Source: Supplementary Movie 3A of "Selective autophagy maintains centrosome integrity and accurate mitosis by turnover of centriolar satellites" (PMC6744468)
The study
The authors use siRNA to deplete proteins needed for autophagy (such as ULK1 or ATG7) in cultured human U2OS osteosarcoma cells, and examine centrosomes, spindles and cell division by live imaging and fixed-cell staining.

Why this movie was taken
It belongs to a live-imaging set comparing control cells with cells depleted of ULK1 or ATG7. This one is labelled siATG7. The cells stably express mRFP-α-tubulin (red, microtubules) and histone H2B-GFP (green, chromatin). Single merged panel; widefield fluorescence Z-stacks, 40x objective, deconvolved and projected. Recording began 48 h after the first siRNA treatment, with one image every 5 min. The printed clock runs from −5 to 230 min, where 0 is nuclear-envelope breakdown. Scale bar 10 µm. The paper does not say how Movie 3A differs from Movie 3B.

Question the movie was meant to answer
When ATG7 is depleted, how do the spindle poles, microtubules and chromosomes behave before and after nuclear-envelope breakdown, and how does mitosis proceed over time?

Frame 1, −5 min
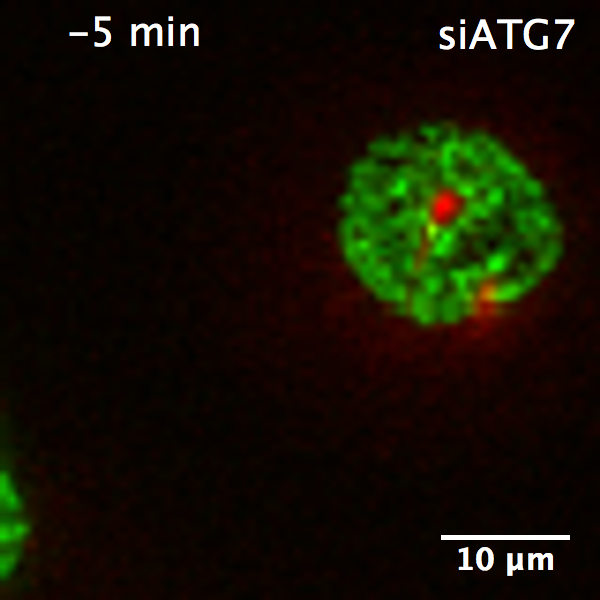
This U2OS cell is in late prophase, packing its chromosomes inside a still-bounded nucleus while its centrosomes prepare to become spindle poles. H2B-GFP shows chromatin gathered into coarse clumps and threads that end at a smooth nuclear border about 17 µm across, and the clock puts envelope breakdown within 5 min.

Each centrosome is a centriole pair in a pericentriolar matrix that nucleates microtubules. It normally duplicates once per cycle, so a cell enters mitosis with two, which motors push apart along the nucleus. After breakdown, their microtubules capture kinetochores, and the spindle checkpoint delays anaphase until all chromosomes are attached. ATG7 is the E1-like enzyme that drives LC3 lipidation, so its depletion should impair autophagosome formation. The experiment asks whether that loss disturbs the poles and, through them, division.

mRFP-α-tubulin marks two separated microtubule-organizing foci here: a strong one projected over the nucleus, with a thin microtubule bundle leading away, and a weaker, more diffuse one at the nuclear edge, roughly 8 µm away. The inequality may reflect different nucleating activity or simply depth. Tubulin cannot count centrioles, so each focus could hold one centrosome or several clustered together; two foci do not yet establish a normal centrosome number.

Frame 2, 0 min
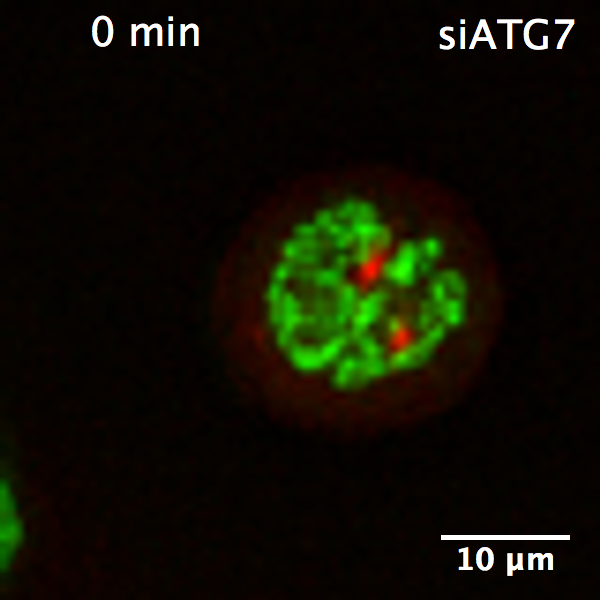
The cell has crossed into prometaphase: its nuclear envelope has broken down, giving microtubules access to the chromosomes. H2B-GFP shows the change as the smooth nuclear border gives way to a ragged outline of thick, separate chromosome segments with clear gaps between them. Cdk1-driven lamina and pore disassembly is the known cause of breakdown, though neither is labelled here.

The cell body is now round, its faint mRFP-α-tubulin haze filling a disc about 22 µm across, consistent with mitotic rounding and disassembly of interphase microtubules.

Both poles lie within the chromosome mass, and the weaker one has become compact and nearly as strong as the other. That favours pole maturation or a change in depth over a lasting difference in nucleation. They sit about 6 µm apart in projection, with no clear spindle between them, so capture has probably only begun. A faint tubulin smudge beside the chromosomes, away from both poles, is too weak to call a third pole.

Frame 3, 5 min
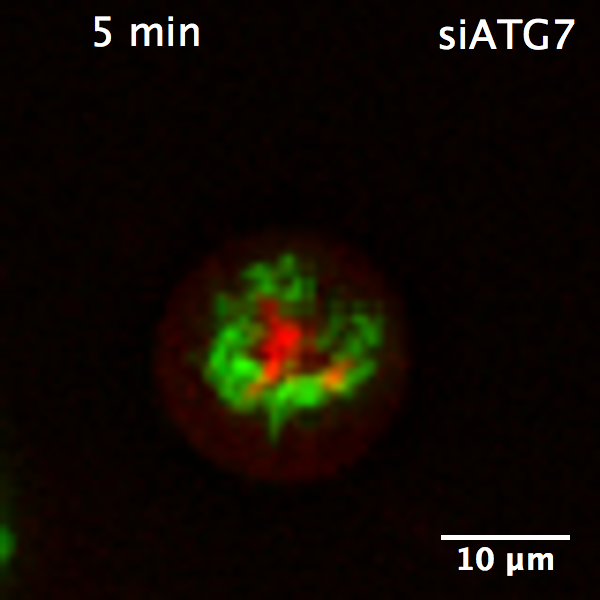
The cell is in prometaphase and its microtubules are now building a spindle among the chromosomes. mRFP-α-tubulin has grown from two compact foci into an irregular mass about 5-6 µm long, consistent with new nucleation and growth from the poles and around chromatin. H2B-GFP shows the chromosomes pulled into a horseshoe around it, with one pointed arm projecting outward. Chromosomes commonly ring the young spindle in normal prometaphase, so this alone is not a defect; no metaphase plate has formed.

The pole layout is less orthodox. A separate tubulin focus sits within the chromatin about 5 µm to the side of the central mass, off its long axis, and a fainter patch lies beyond the mass's lower end. This could mean more than two poles, or a tilted bipolar spindle with kinetochore bundles flattened by projection. The cell has shifted and may have rotated, so individual poles cannot be matched across the interval.

The cell has also rounded further, to about 19-20 µm across.

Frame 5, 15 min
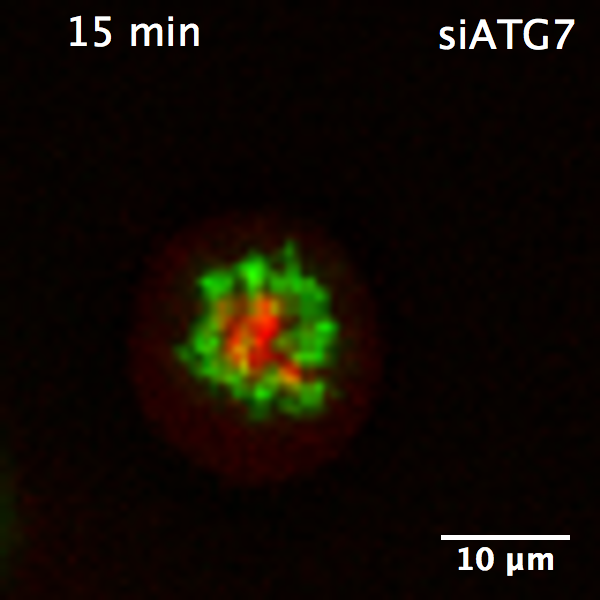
The chromosomes have been drawn into a nearly closed rosette around the spindle, probably as kinetochores attach to microtubules while polar ejection forces push the arms outward. Most of this happened in the first 5 min: H2B-GFP contracted from about 15 to 11-12 µm across and the horseshoe's gap narrowed, with little further compaction by 15 min. Short arms project outward from the rosette.

The spindle has also gained microtubules, its mRFP-α-tubulin mass broadening and splitting into several bundles. The lateral focus persisted, becoming compact at 10 min and then joining the central mass through a short tubulin bridge, about 4 µm from its centre. That persistence makes it a real spindle element, probably a pole.

A tilted bipolar spindle viewed nearly end-on would give this ring, with the lateral focus as one pole, but so could several poles clustered inside the chromosomes. No edge-on plate is visible, and at 15 min this is still within ordinary prometaphase timing, so no delay can be inferred.

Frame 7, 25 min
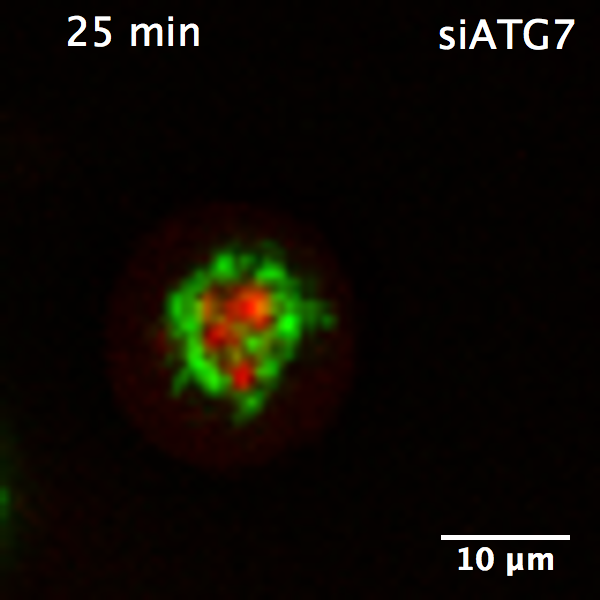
The spindle is reorganizing from one central mass into several separate microtubule foci, which strengthens the case for more than two poles. The bundles were still largely merged at 20 min. By 25 min, mRFP-α-tubulin resolves into a strong focus, a second about 3.5 µm away, and a compact third about 5 µm from the strongest, with a weaker patch beside them. The compact one is probably the lateral focus, which stayed distinct at 20 min.

Chromosomes now encircle these foci and also lie between them. The H2B-GFP ring closed by 20 min, then narrowed to about 10 µm and tapered toward the compact focus, as if microtubules there were reshaping it. A few chromosome segments still project outward, so alignment is incomplete.

Extra centrosomes or split poles could give this layout, but so could kinetochore bundles of a tilted bipolar spindle seen end-on. Sister chromatids show no sign of separating, and 25 min is still too early to call a delay.

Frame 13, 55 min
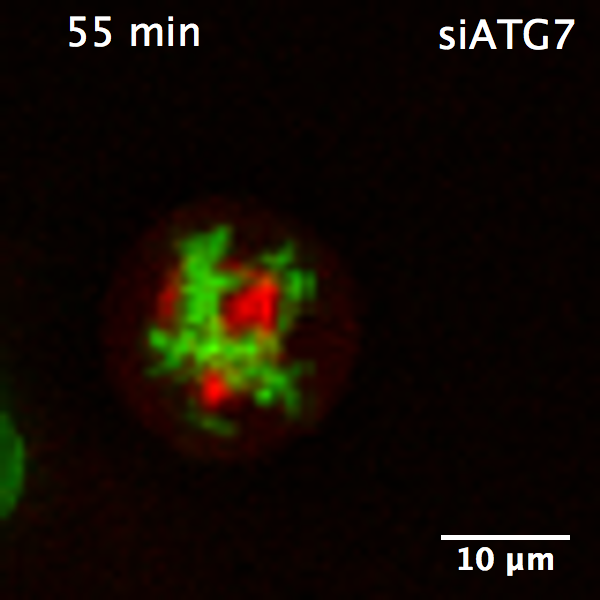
The spindle has become multipolar, with at least three poles pulling the chromosomes into a branched plate. The compact focus left the chromatin ring by 30 min, and the ring then broke up. A faint separate tubulin focus was visible at 30-35 min on the flank opposite the main mass's brightest part. By 45 min the cell looked almost bipolar, with a chromatin band between the compact pole and the larger tubulin mass. At 50 min the chromosomes spread again, and mRFP-α-tubulin resolved a third focus on that same flank, which persists at 55 min at the opposite edge of the chromatin from the large mass.

The three foci lie about 7-8 µm apart, with one H2B-GFP arm between each of two pole pairs. This makes a single tilted bipolar spindle unlikely. The third pole may have grown from the faint flank focus, separated from the larger mass or rotated into view; extra centrosomes and pole fragmentation both remain possible.

Chromosomes also lie beyond the large mass, and one has stayed behind the compact pole since 30 min, so alignment is incomplete. No anaphase by 55 min probably reflects continuing checkpoint activity. It is not yet clearly late: control cells in this set separated chromosomes at about 50 and 90 min.

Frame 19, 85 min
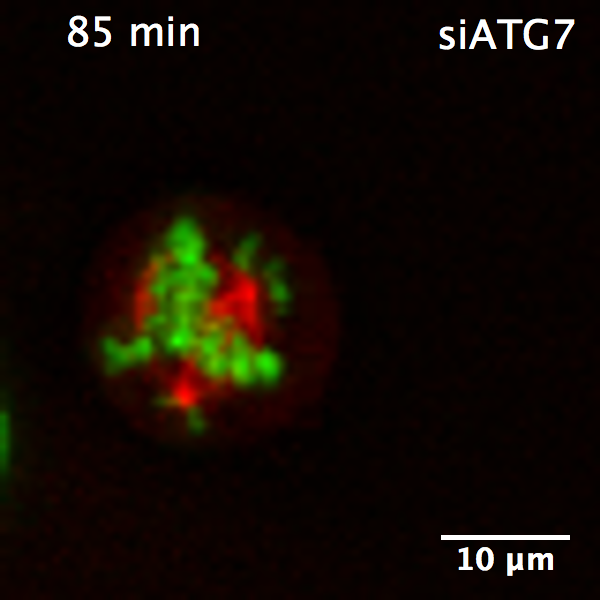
The spindle has settled into a stable tripolar form, and its three poles now hold most chromosomes in a three-armed plate. mRFP-α-tubulin foci keep the same arrangement throughout these 30 min, spreading only slightly to about 8-9 µm apart, which argues strongly against a bipolar spindle simply turning in view. The side pole differs from the others: it stays weaker and lengthens into a curved band about 5 µm long, while the compact pole remains a focus of about 2-3 µm. It is probably poorly focused or nucleates fewer microtubules, though depth could contribute.

The chromosomes shifted irregularly until about 70 min, then H2B-GFP consolidated into thicker arms from 75 min. A third arm is now distinct, so each pole pair has chromatin between it, as expected if kinetochores are balanced between neighbouring poles. Merotelic attachment, one kinetochore held by two poles, is a known risk of this geometry but cannot be resolved here.

A few chromosomes remain behind the large and compact poles, probably attached to one pole only. They could sustain the checkpoint. At 85 min the cell is still round without anaphase, which suggests delay but is not conclusive: of two control cells in this set, one separated chromosomes at about 50 min and one at about 90 min. The extra pole's origin remains open.

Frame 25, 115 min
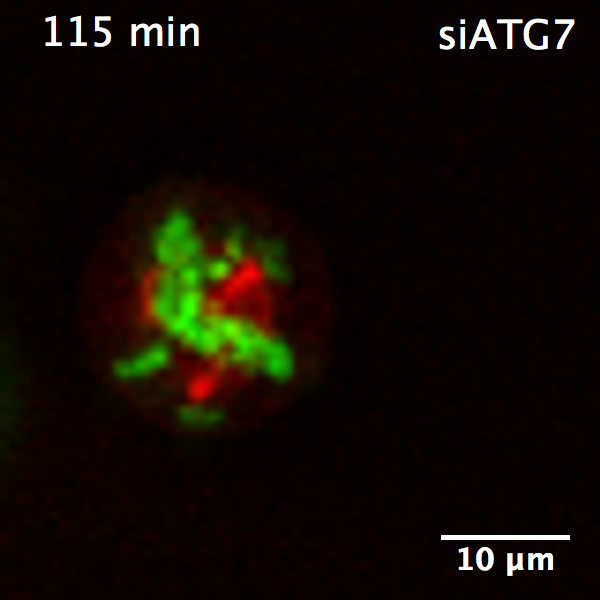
The cell is held in a prometaphase-like arrest, with its tripolar spindle maintained and its chromosomes sorted further between poles but not separated. The three mRFP-α-tubulin poles keep their arrangement, about 8-9.5 µm apart, so the geometry is now self-sustaining, probably because opposing pulls balance.

Within it, H2B-GFP arms sharpen. The two arms facing the large pole form a continuous bent plate by 100-105 min, while the short arm between the side and compact poles loses its visible link to the hub from about 105 min and remains largely detached. Its chromosomes are probably held by just those two poles. This is not anaphase: no arm splits into paired sister masses moving toward poles.

Chromosomes persist behind the large and compact poles, so congression is still failing there. Their kinetochores, if unattached or lacking tension, could keep the checkpoint active. At 115 min a delay is now likely, because two control cells in this set reached anaphase at about 50 and 90 min and neither kept chromosomes in separate arms. Attributing the delay to ATG7 loss needs many cells of each kind.

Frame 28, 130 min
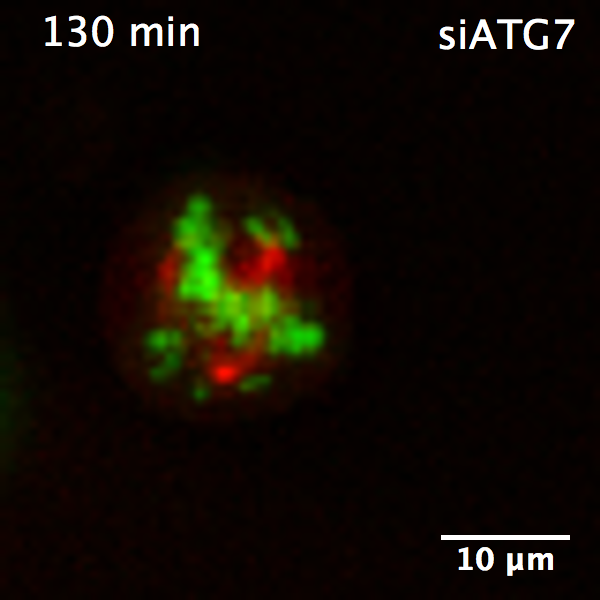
The cell remains in its prolonged tripolar mitosis, but its chromosome arms are becoming less orderly instead of settling into a metaphase plate. The three mRFP-α-tubulin poles keep their arrangement, about 8-10 µm apart, so the loosening comes without any collapse or clustering of poles.

H2B-GFP shows the bent plate still largely intact at 120 min. By 125 min segments extend from it toward the large pole, and by 130 min its centre is patchy and less sharply joined to the arms. The short arm nearly reconnects with the hub at 125 min, then becomes a separate, curved cluster. Such quick reversals suggest unstable kinetochore attachments being released and remade.

Chromosomes still sit behind the large and compact poles, two separate pieces now behind the latter, so the checkpoint probably remains active. Early anaphase or cohesion fatigue, in which sisters come apart under sustained pulling, could also loosen the plate. However, no paired masses are moving poleward and the cell is still round, so anaphase is not established.

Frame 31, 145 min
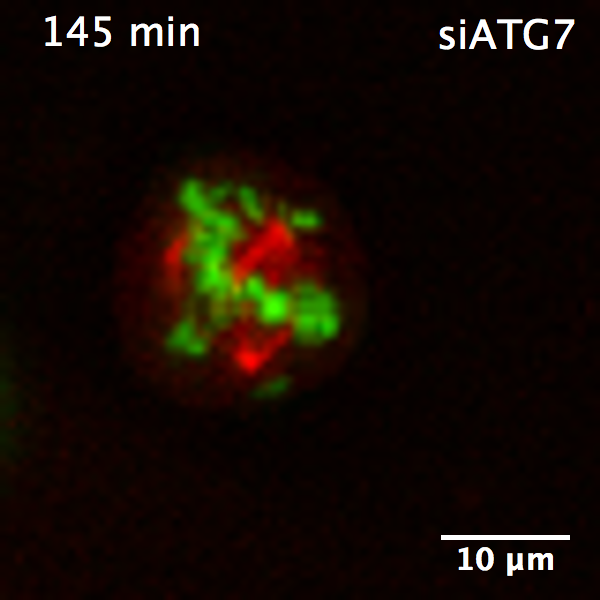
The cell is still held in tripolar mitosis, with its chromosomes repeatedly gathered and dispersed between poles that keep their arrangement, about 8.5-10.5 µm apart. The loosening seen at 130 min was partly reversed: by 140 min H2B-GFP had regrouped into a dense band through the hub. By 145 min that band had thinned and broken up, leaving a bright clump and a separate cluster along the arm between the large and compact poles. Such swings favour attachments being made and lost over a progressive anaphase.

mRFP-α-tubulin now resolves a wedge of bundles from the large pole toward the hub and a V-shaped pair from the compact pole. These are probably kinetochore fibres, so the poles are still engaging chromosomes.

The short arm drew together and moved nearer the hub. Only one of two pieces behind the compact pole remains visible at 145 min; the other may have congressed or changed depth. Chromosomes still lie behind the large pole, so the checkpoint probably remains unsatisfied. Cohesion fatigue remains possible, since individual chromatids cannot be resolved.

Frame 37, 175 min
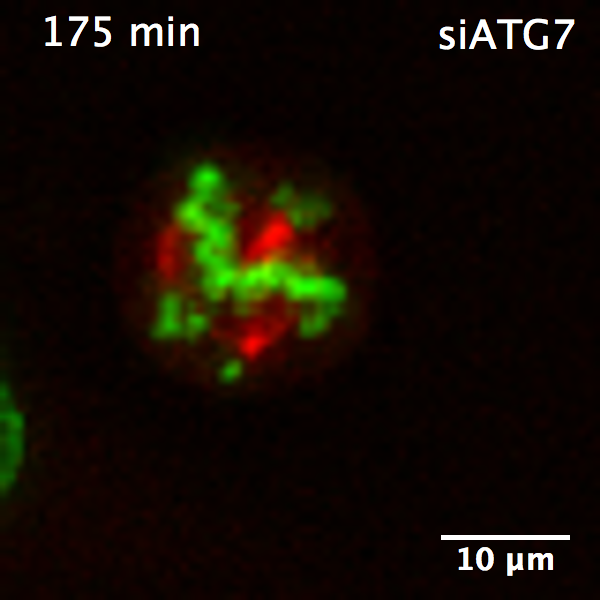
The cell remains in tripolar mitosis nearly three hours after envelope breakdown, and it has rebuilt much of its chromosome plate instead of disintegrating further. H2B-GFP filled the hub by 155 min, opened into looser strands around 160-170 min, then sharpened by 175 min into a narrow bent plate facing the large pole, much like that at 100-105 min. This reversibility weakens the case for extensive cohesion fatigue, because scattered single chromatids should realign poorly.

mRFP-α-tubulin poles stay about 8.5-10 µm apart and still send bundles toward the plate, so force balance persists without clustering into two poles.

Between the side and compact poles, chromosomes stretched into a strand reaching behind the compact pole at 160 min, then split into separate pieces. They probably exchange attachments there. With chromosomes still behind the large and compact poles, the checkpoint probably remains active. A fainter cluster beside the plate's outer end, toward the compact pole, has no clear partner moving the opposite way, so anaphase is not established.

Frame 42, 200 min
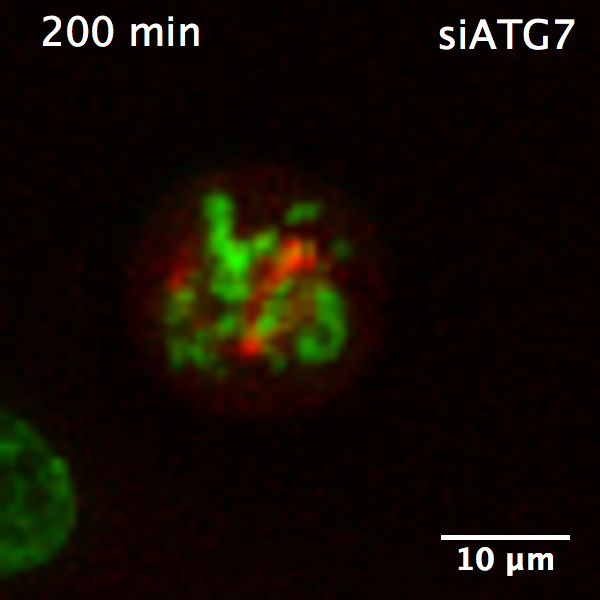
The cell is still in mitosis at 200 min, but the plate it had rebuilt is coming apart on both sides of the compact pole. H2B-GFP loosens at the hub by 180 min, spreads toward the compact pole by 185 min and is scattered by 190 min. By 195-200 min the outer chromosomes of the arm between the large and compact poles form a curved cluster, while an mRFP-α-tubulin bundle runs almost directly between those two poles. The short arm between the side and compact poles also loosens into several pieces. The arm between the large and side poles stays compact, so attachments are probably failing locally.

The three poles persist, but the compact one has moved 1-2 µm closer to the others, perhaps because fewer chromosomes now resist inward forces. From 185 min the spindle also holds about a quarter less tubulin relative to the cytoplasm than over 90-180 min, so it is probably losing microtubules as the plate fails. The piece behind the compact pole is no longer distinct after 190 min and may have rejoined the scattered chromatin.

Progressive loss of sister cohesion is now more plausible than at 175 min, though unstable attachments could also explain this. Early asynchronous anaphase cannot be excluded, but poles are not separating in step, no matched masses move poleward, and the cell remains round without a furrow.

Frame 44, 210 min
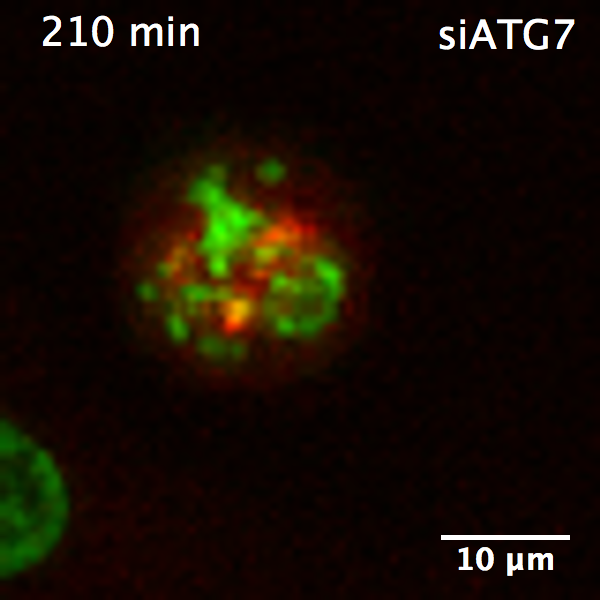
The cell remains in tripolar mitosis, and its chromosomes are now dividing into three unequal groups that lie mostly between poles rather than at them. That argues against ordinary poleward anaphase and favours continued loss of coordinated attachment, possibly with cohesion fatigue. By 205 min H2B-GFP stretches from the compact plate as a column reaching the compact pole. By 210 min it has shortened, leaving a thick, branched mass facing the large pole and some chromatin still over the compact pole. The cluster outside the large and compact poles, already curved at 200 min, closes into a ring about 6 µm across, while the loosened short arm stays in separate pieces.

The mRFP-α-tubulin bundle between the large and compact poles becomes shorter and more diffuse. By 210 min the side pole has spread into a broader, fainter band about 1-2 µm nearer the compact pole, and the large pole is also weaker relative to the cytoplasm. The spindle is therefore probably still weakening, though slight defocus could contribute.

The ring could be a chromosome rosette or chromatin clustering before mitotic exit, but the cell stays round and unfurrowed, so exit is not established.

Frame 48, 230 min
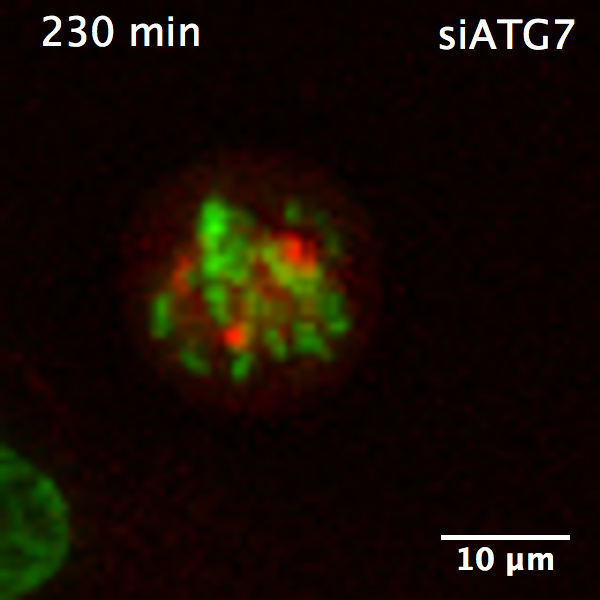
The recording ends with this cell still in mitosis nearly four hours after envelope breakdown, its three poles still present but most chromosomes scattered around them. The H2B-GFP ring opened by 215 min and broke into separate pieces by 220 min, so it was probably a transient chromosome rosette, not a re-forming nucleus. By 230 min, only the arm between the large and side poles remains a dense column; small condensed pieces fill the other spaces and lie behind the large and compact poles.

mRFP-α-tubulin at the large and compact poles is compact again, about 8 µm apart, so these poles still gather microtubules. The spindle as a whole has not recovered: its tubulin relative to the cytoplasm stays about 30% lower than over 90-180 min, and the side pole and the bundles between poles remain faint. Failing attachments and a thinning spindle probably act together, perhaps with some cohesion fatigue, though single chromatids remain unresolved.

The cell shows no furrow, decondensation or coordinated poleward movement, consistent with continuing checkpoint arrest. Its fate, the extra pole's origin and ATG7's specific role remain undetermined here.

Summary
A mitotic spindle normally pulls on paired sister kinetochores from two poles, and the checkpoint blocks anaphase until all are attached. In this siATG7-treated U2OS cell, two mRFP-α-tubulin foci accompanied condensing chromatin at −5 min, and the envelope broke down by 0 min. Microtubules then grew into a central mass ringed by chromosomes at 5-15 min. The mass resolved into several foci at 25 min, looked briefly near-bipolar at 45 min, and had a distinct third pole from 50 min.

From 85 to about 175 min the poles stayed about 8-10 µm apart, probably balanced by their pull on shared chromosomes. The third pole was a weak curved band, unlike the compact pole. H2B-GFP formed a three-armed plate that loosened and regrouped, while some chromosomes stayed behind poles. Such chromosomes, probably improperly attached, could have kept the checkpoint active. From 180 min the plate came apart unevenly, and from 185 min the spindle held about 25-30% less tubulin relative to the cytoplasm than over 90-180 min. At 230 min the cell was still round, with condensed, scattered chromosomes, three poles and no anaphase or furrow.

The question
The movie answers partly. It shows clearly that this cell began with two visible foci (−5 and 0 min), became tripolar (suggestive at 25 min, resolved from 50 min, stable by 85 min), kept three poles (115 and 175 min) and failed to align its chromosomes or divide by 230 min. Control cells in the companion movies did better: one had a plate by 10 min and anaphase at about 50 min, and a slower one reached anaphase at about 90 min. A companion siULK1 cell was, like this one, still in mitosis at 220 min.

It cannot show what created the third pole, because tubulin does not count centrioles. One cell, with no ATG7 measurement here, cannot establish that depletion caused the defect or how often it occurs. Checkpoint activity is inferred, and the cell's fate lies beyond the recording.

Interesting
1. The third pole became resolvable only after envelope breakdown, on a flank where a faint focus was visible at 30-35 min. In HeLa cells held in metaphase, chromosomes scatter first and extra poles follow (PMC3149067). Here the pole came more than two hours before the final scattering, so long arrest probably did not create it. Spindle forces may have split a weakened pole, as pericentriolar material fragments near metaphase in Myo10-depleted HeLa cells (PMC12121739), or hidden extra centrosomes may have dispersed. Confidence is moderate in the timing and low in the cause. Live centrin and γ-tubulin markers would separate these: a pole without centrioles means matrix fragmentation, one centriole means disengagement, and two mean an extra centrosome.

2. The plate regrouped until 175 min, then scattered on both sides of the compact pole while the arm between the large and side poles stayed dense. Cohesion may fail locally after long arrest, attachments may be unstable there, or the thinning spindle may lose its grip. Confidence is high in the asymmetry and low in cohesion fatigue. Paired kinetochore markers would reveal single chromatids, and WAPL depletion should delay scattering if cohesion fails; in arrested HeLa cells it moved scattering from about 78 to 134 min (PMC3149067).

3. The side pole stayed weak and spread over about 4-5 µm for most of the arrest, yet the poles never clustered durably. It may be a matrix fragment that focuses few microtubules, though depth could contribute. Confidence is moderate in the shape and low in the cause. EB3 comet counts and pericentrin staining would measure its activity, and raising HSET (KIFC1) would test whether clustering is limiting.

